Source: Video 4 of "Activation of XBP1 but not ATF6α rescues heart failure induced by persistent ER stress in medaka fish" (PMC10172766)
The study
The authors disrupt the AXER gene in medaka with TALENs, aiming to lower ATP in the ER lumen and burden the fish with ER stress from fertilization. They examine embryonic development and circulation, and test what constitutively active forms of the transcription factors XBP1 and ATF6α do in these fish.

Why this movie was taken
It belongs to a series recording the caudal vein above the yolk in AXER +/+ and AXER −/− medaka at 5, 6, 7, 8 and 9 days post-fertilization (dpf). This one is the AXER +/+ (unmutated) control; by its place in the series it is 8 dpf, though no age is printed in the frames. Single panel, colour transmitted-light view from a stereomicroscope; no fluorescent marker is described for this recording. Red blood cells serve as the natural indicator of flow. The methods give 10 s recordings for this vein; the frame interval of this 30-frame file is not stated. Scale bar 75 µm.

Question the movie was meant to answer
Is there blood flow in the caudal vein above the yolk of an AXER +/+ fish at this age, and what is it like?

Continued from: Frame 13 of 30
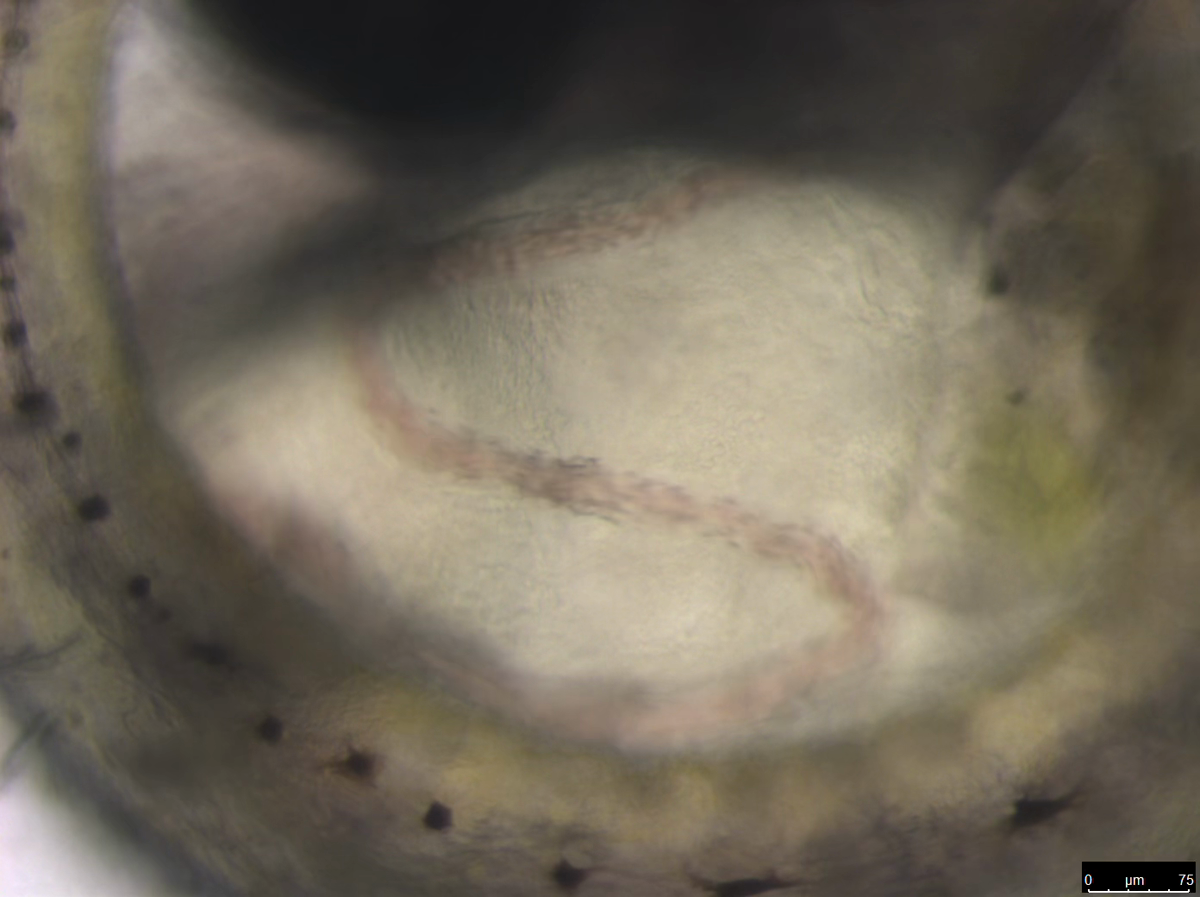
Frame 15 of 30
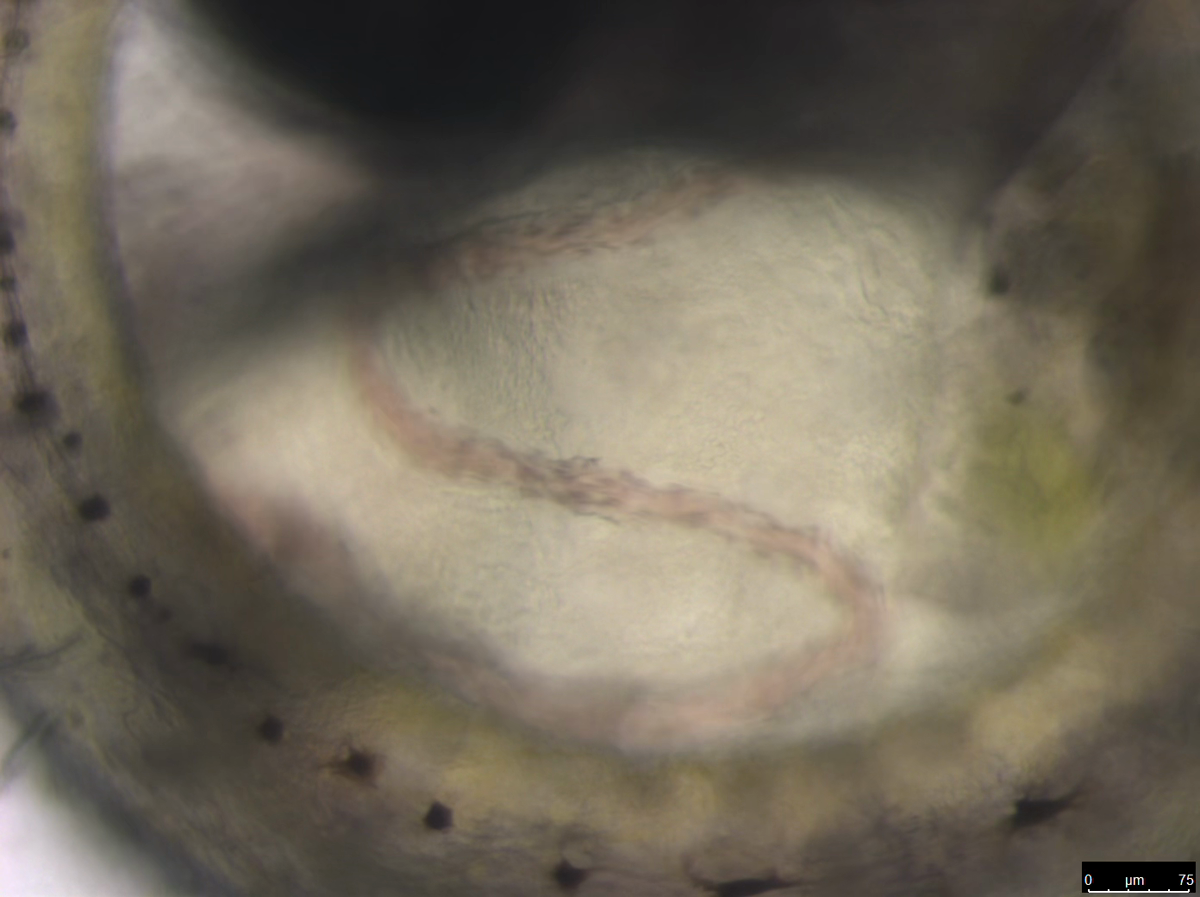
Flow quickens to about 50 µm per interval, and the red-cell load passes on along the vein. A dense group at the entry to the far bend moves off, leaving a paler, smoother column of the same width, while a new dense group arrives in the middle stretch. The vein's course and the yolk texture hold still. Such quick, reversible filling without narrowing fits plasma-rich and cell-rich blood passing in turn.

The dark patch in the middle stretch needs a correction: its jagged fringes stay fixed, but its interior smears lengthwise and then turns grainy again, so part of that darkness is probably red cells moving beneath or beside a stationary wall or pigment structure.

The probable heart brightens once more, four frames after the last time, as the cells take their longer steps. If these 30 frames span the stated 10 s, they lie about a third of a second apart and this rhythm would be only about 43 per minute. Medaka embryos near hatching reach about 175 beats per minute at 28 °C [PMC7005164], so either the frames are closer together or the sampling folds a faster beat into a slow one.

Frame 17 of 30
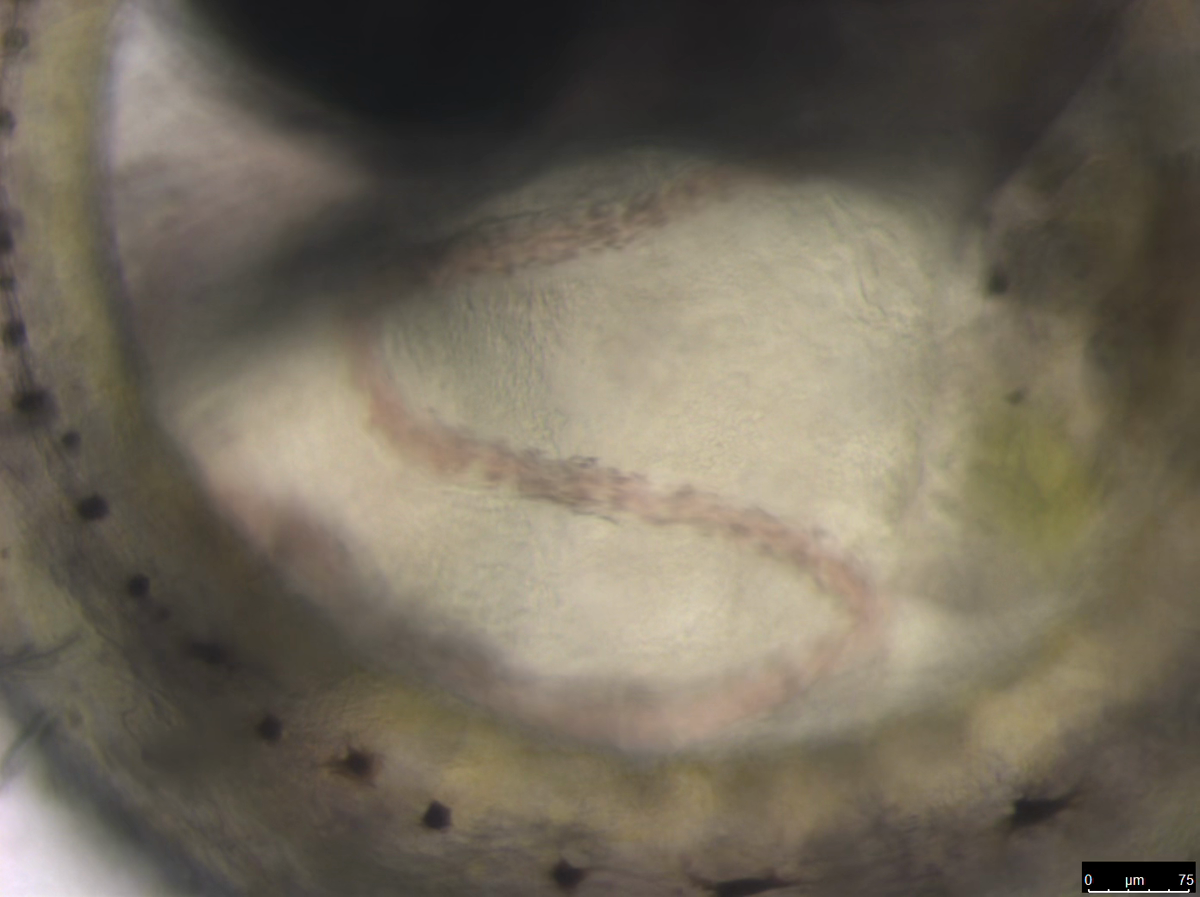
Blood keeps flowing through the vein at about 45 µm per interval, and a dense group of red cells moves from the middle stretch onto the approach to the far bend. Beyond the dark patch the column first breaks into clusters separated by paler gaps. One frame later the middle stretch is paler still, and short, dark outlines fill the column reaching toward the far bend. The stretch nearest the head also becomes grainier, with many separate outlines aligned with the flow axis.

Sharper outlines in both stretches at once might suggest a slowing along the whole vein, but the cells advance by an ordinary distance, so a change in packing or focus explains them better. The bend beside the head, which I had called consistently smooth, now has a lumpier, ragged-edged column. Depth therefore does not explain all of its smoothness, and passing cell groups probably contribute. The jagged fringes of the dark patch stay fixed, and cells do not accumulate beside them.

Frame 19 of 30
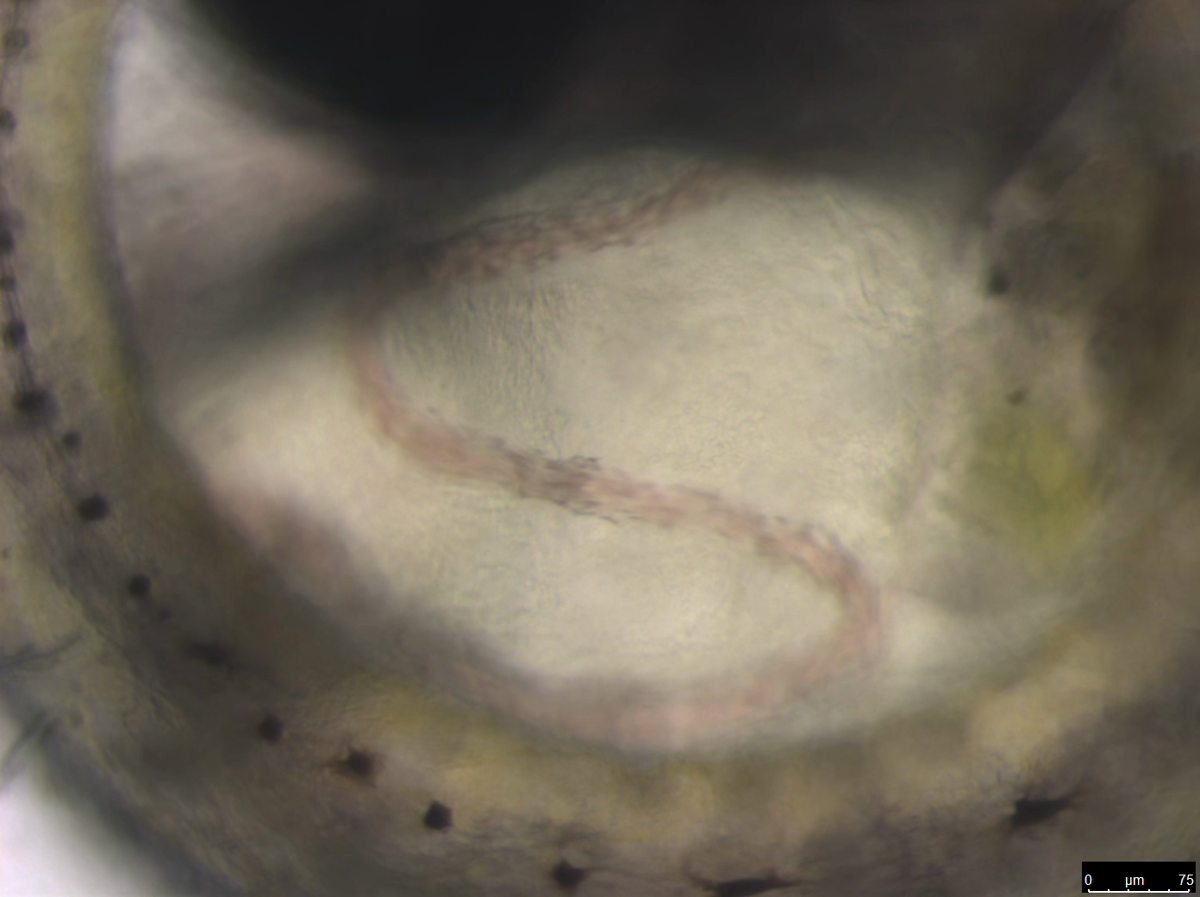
Red cells keep streaming, and the dense group from the approach now enters the far bend. The column at the bend darkens in the first step and begins to clear in the second, while the middle stretch just beyond the dark patch becomes paler. The pattern as a whole advances 45 to 48 µm per step in the same direction, so this is a group of cells carried downstream.

A fainter, out-of-focus vessel reaches the far bend from the opposite side of the yolk. Its blurred contents also move, toward the junction and more slowly than the main stream, so it is probably a tributary adding blood there. Upstream of it no branch is visible, so volume flow between the head and the far bend must be nearly equal.

Just before the dark patch, separate cells give way to lengthwise streaks and then a smooth column, while cells nearest the head stay grainy. Because the shift is similar in each stretch, the contrast more likely reflects cell packing or depth than speed. Nothing in the column indicates arrest or lasting pooling.

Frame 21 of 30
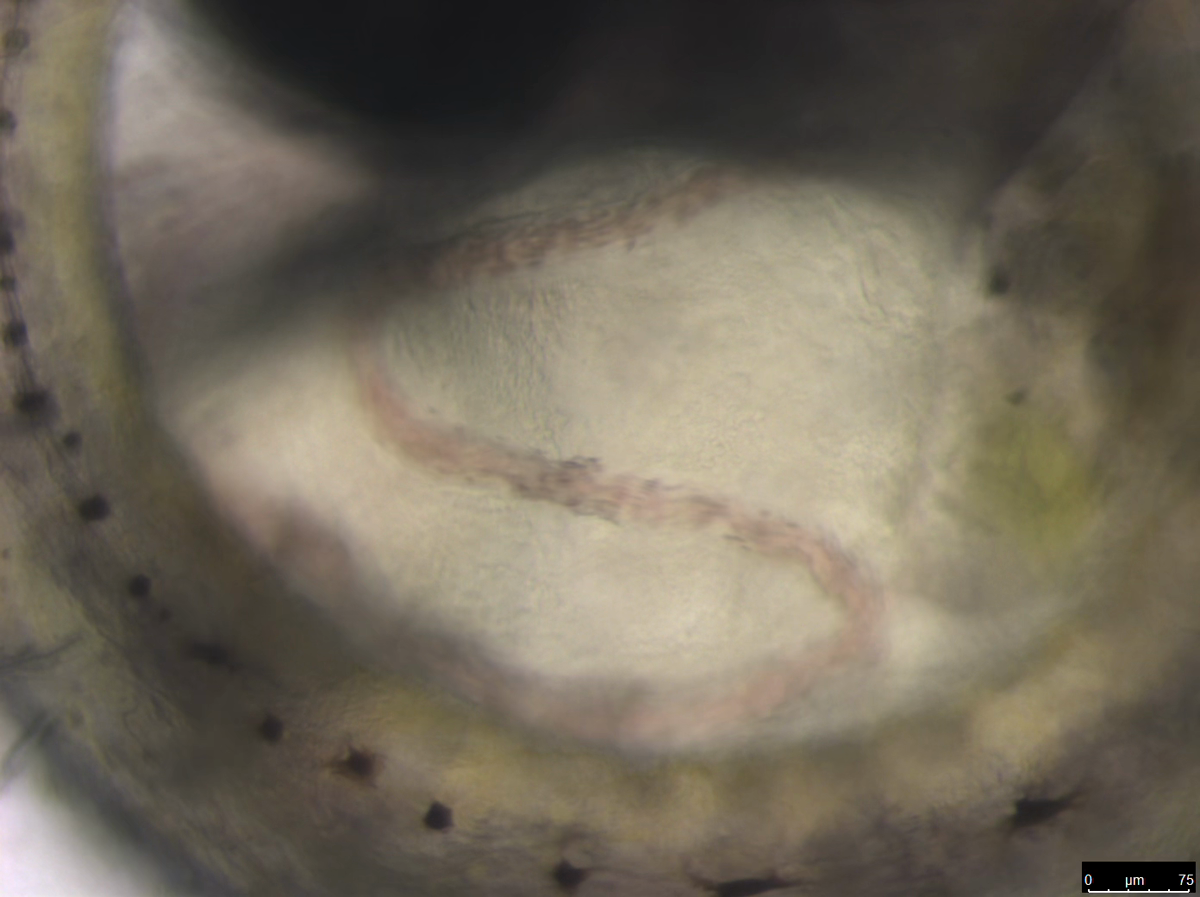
Blood keeps flowing toward the far bend, in a shorter step of about 41 µm followed by one of 45 µm. In the first step pale gaps open in the middle stretch beyond the dark patch, while cells still crowd the entry to the far bend. By the current frame the column at that bend is paler and smoother, because the dense group has moved on round it.

The bend beside the head also looks smooth, but its red-cell column keeps its width of about 27 µm and much the same load. The vein is therefore not narrowing in two places together, and there is no need for a shared fall in venous pressure or calibre; passing plasma-rich blood accounts for the change at the far bend. The probable heart brightens in the first step and then dims, so the shorter step falls close to one point in its beat. Cells nearest the head remain grainy and aligned with the vessel, and none pool at either bend.

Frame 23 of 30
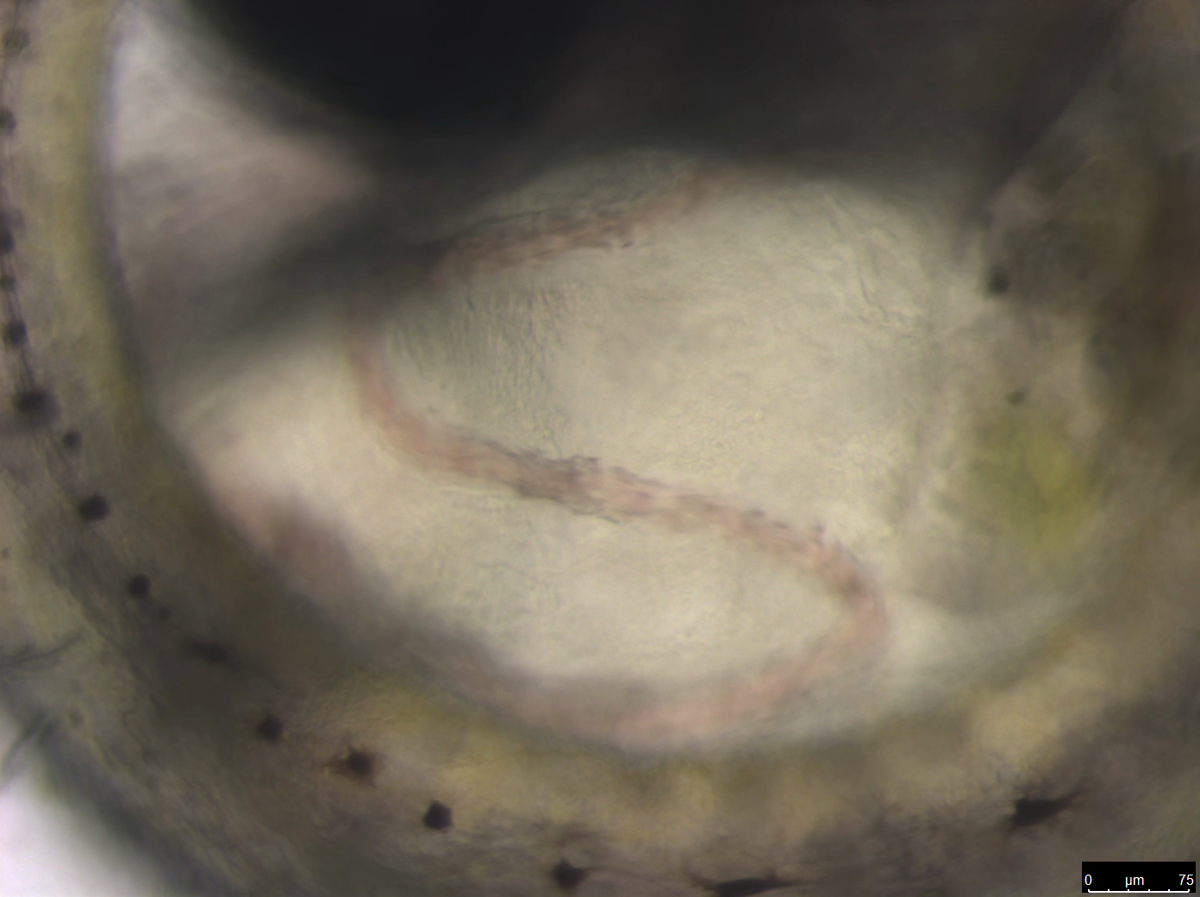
Red cells keep passing through, 45 to 48 µm per step, and different parts of the vein now change in opposite ways. The stretch nearest the head, grainy and well filled until now, carries a paler, looser column by the current frame. Meanwhile a dark cluster on the approach to the far bend is carried into the bend itself. The bend beside the head keeps its width. A general fall in venous pressure should not empty one stretch while another fills, so cell-rich and plasma-rich blood travelling along the vein fits better.

A diffuse shadow over the body wall fades from its place in these frames and shifts toward the yolk margin, while the melanophores below barely move. It might be an out-of-focus part of the embryo or something lying above it, but it is unlikely to be blood in trunk vessels, given its size and slow drift. The vein's course and the fringes of the dark patch hold still, so it does not explain the changes in the vein. No red cells are stalled.

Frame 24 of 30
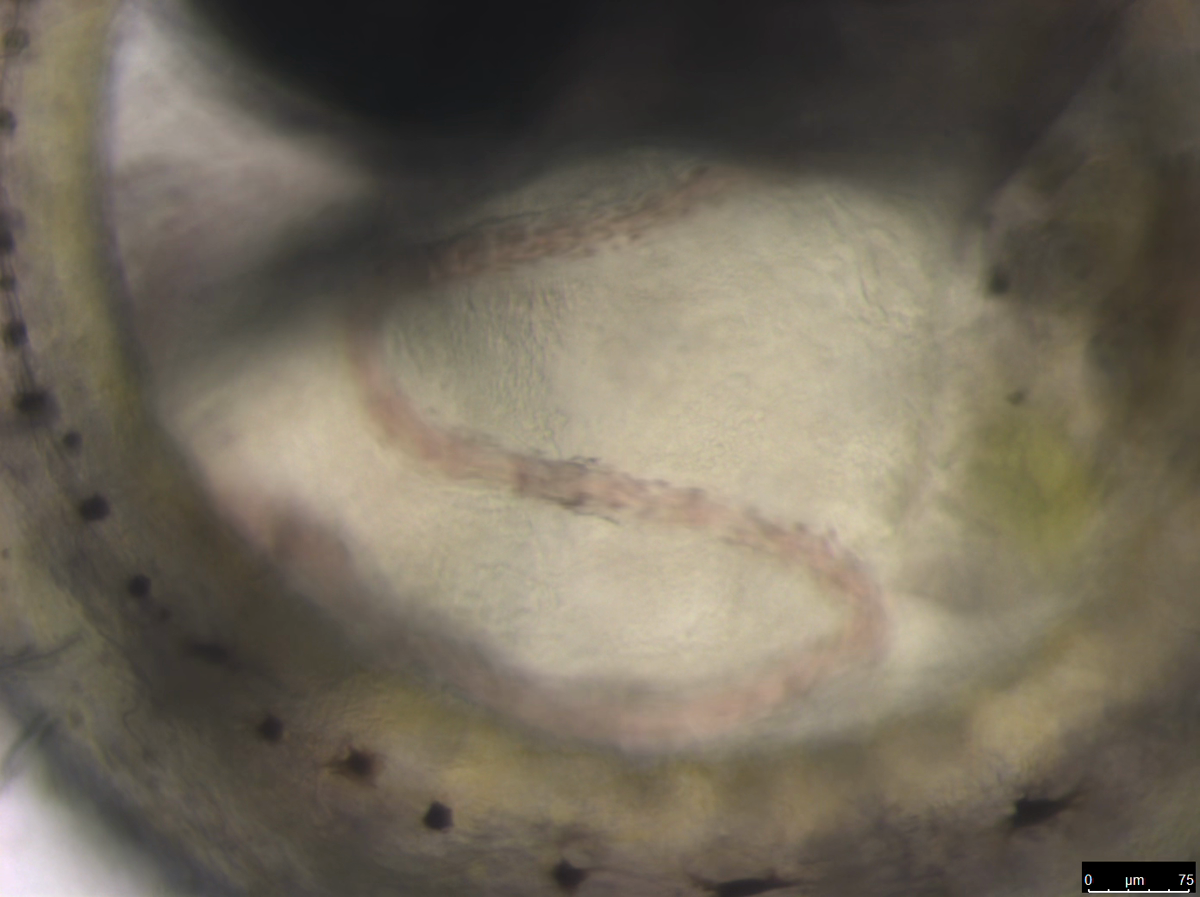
Red cells are still being delivered, and the stretch nearest the head recovers within one frame interval: its pale, streaked column darkens and fills with separate outlines aligned with the flow. Such quick refilling suggests that the previous pallor was a passing cell-poor portion of blood, not a lasting change in the vein.

Beyond the dark patch, cells now form two groups separated by a paler gap, probably plasma or fewer overlapping cells. The dark cluster that sat at the far bend has gone, leaving a smoother column. The stream as a whole advanced about 47 µm in this interval, so the cluster has evidently been carried on round the bend toward the yolk margin.

Small dark outlines on the outer edge of the approach to that bend do not hold their positions. They are probably red cells travelling close to the endothelium rather than cells attached to it. The probable heart brightens again, four frames after its last bright phase.

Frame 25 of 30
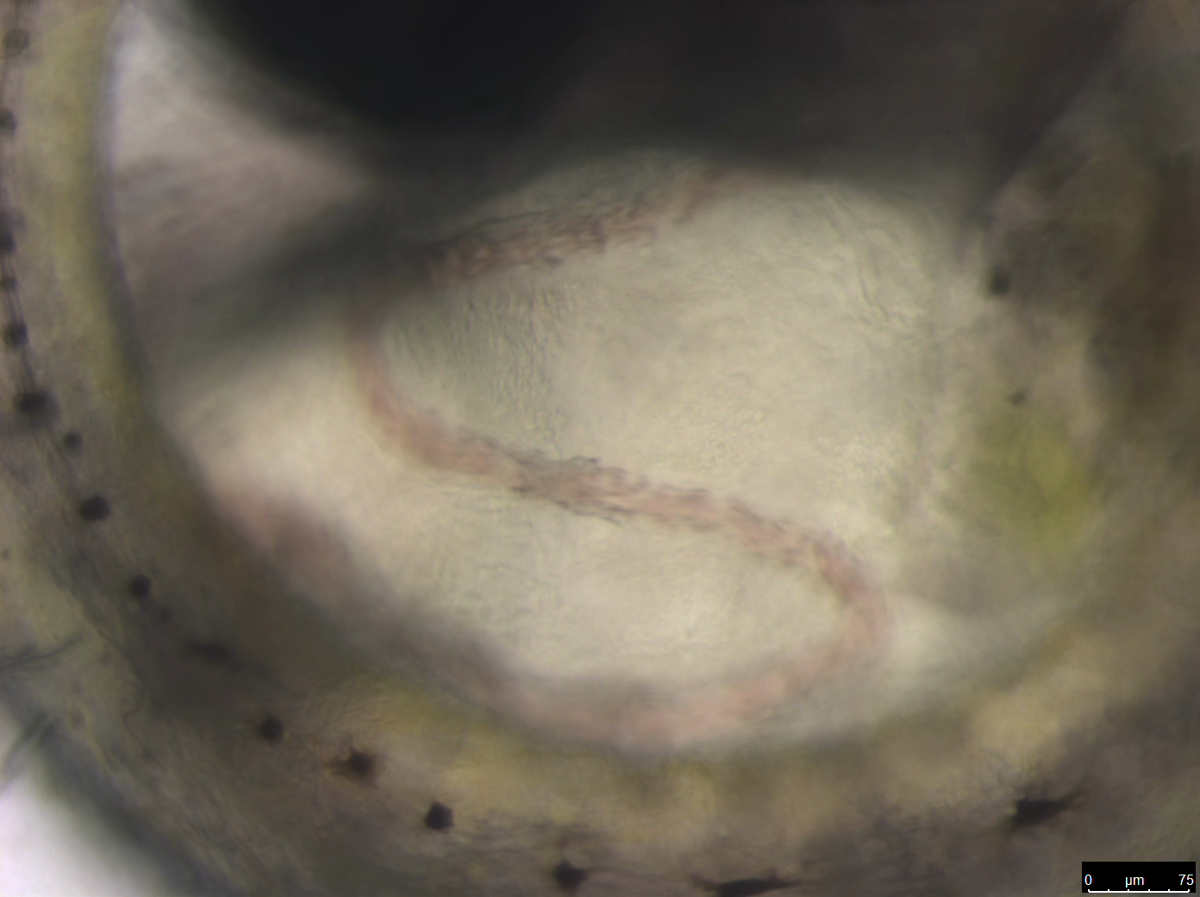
Red cells keep streaming, about 44 µm in this interval. Cells from the groups beyond the dark patch have advanced: the entry to the far bend is darker, and new cells have followed into the middle stretch behind them. The pale gap between the groups was therefore passing plasma or loosely packed cells, part of the moving stream. The short segment just before the patch keeps a similar load, with paler lanes still in it.

The blunt, dark end of the patch facing the bend beside the head has dissolved into lengthwise streaks, while the jagged fringes remain. This supports the idea that the patch combines moving red cells with a fixed wall or pigment structure.

In the stretch nearest the head, cells are less evenly spread than one frame ago: a darker cluster lies part-way along it, with looser streaks beside it. Since loading rises in one stretch while becoming patchier in another, local differences in cell packing explain this better than a vein-wide change in speed.

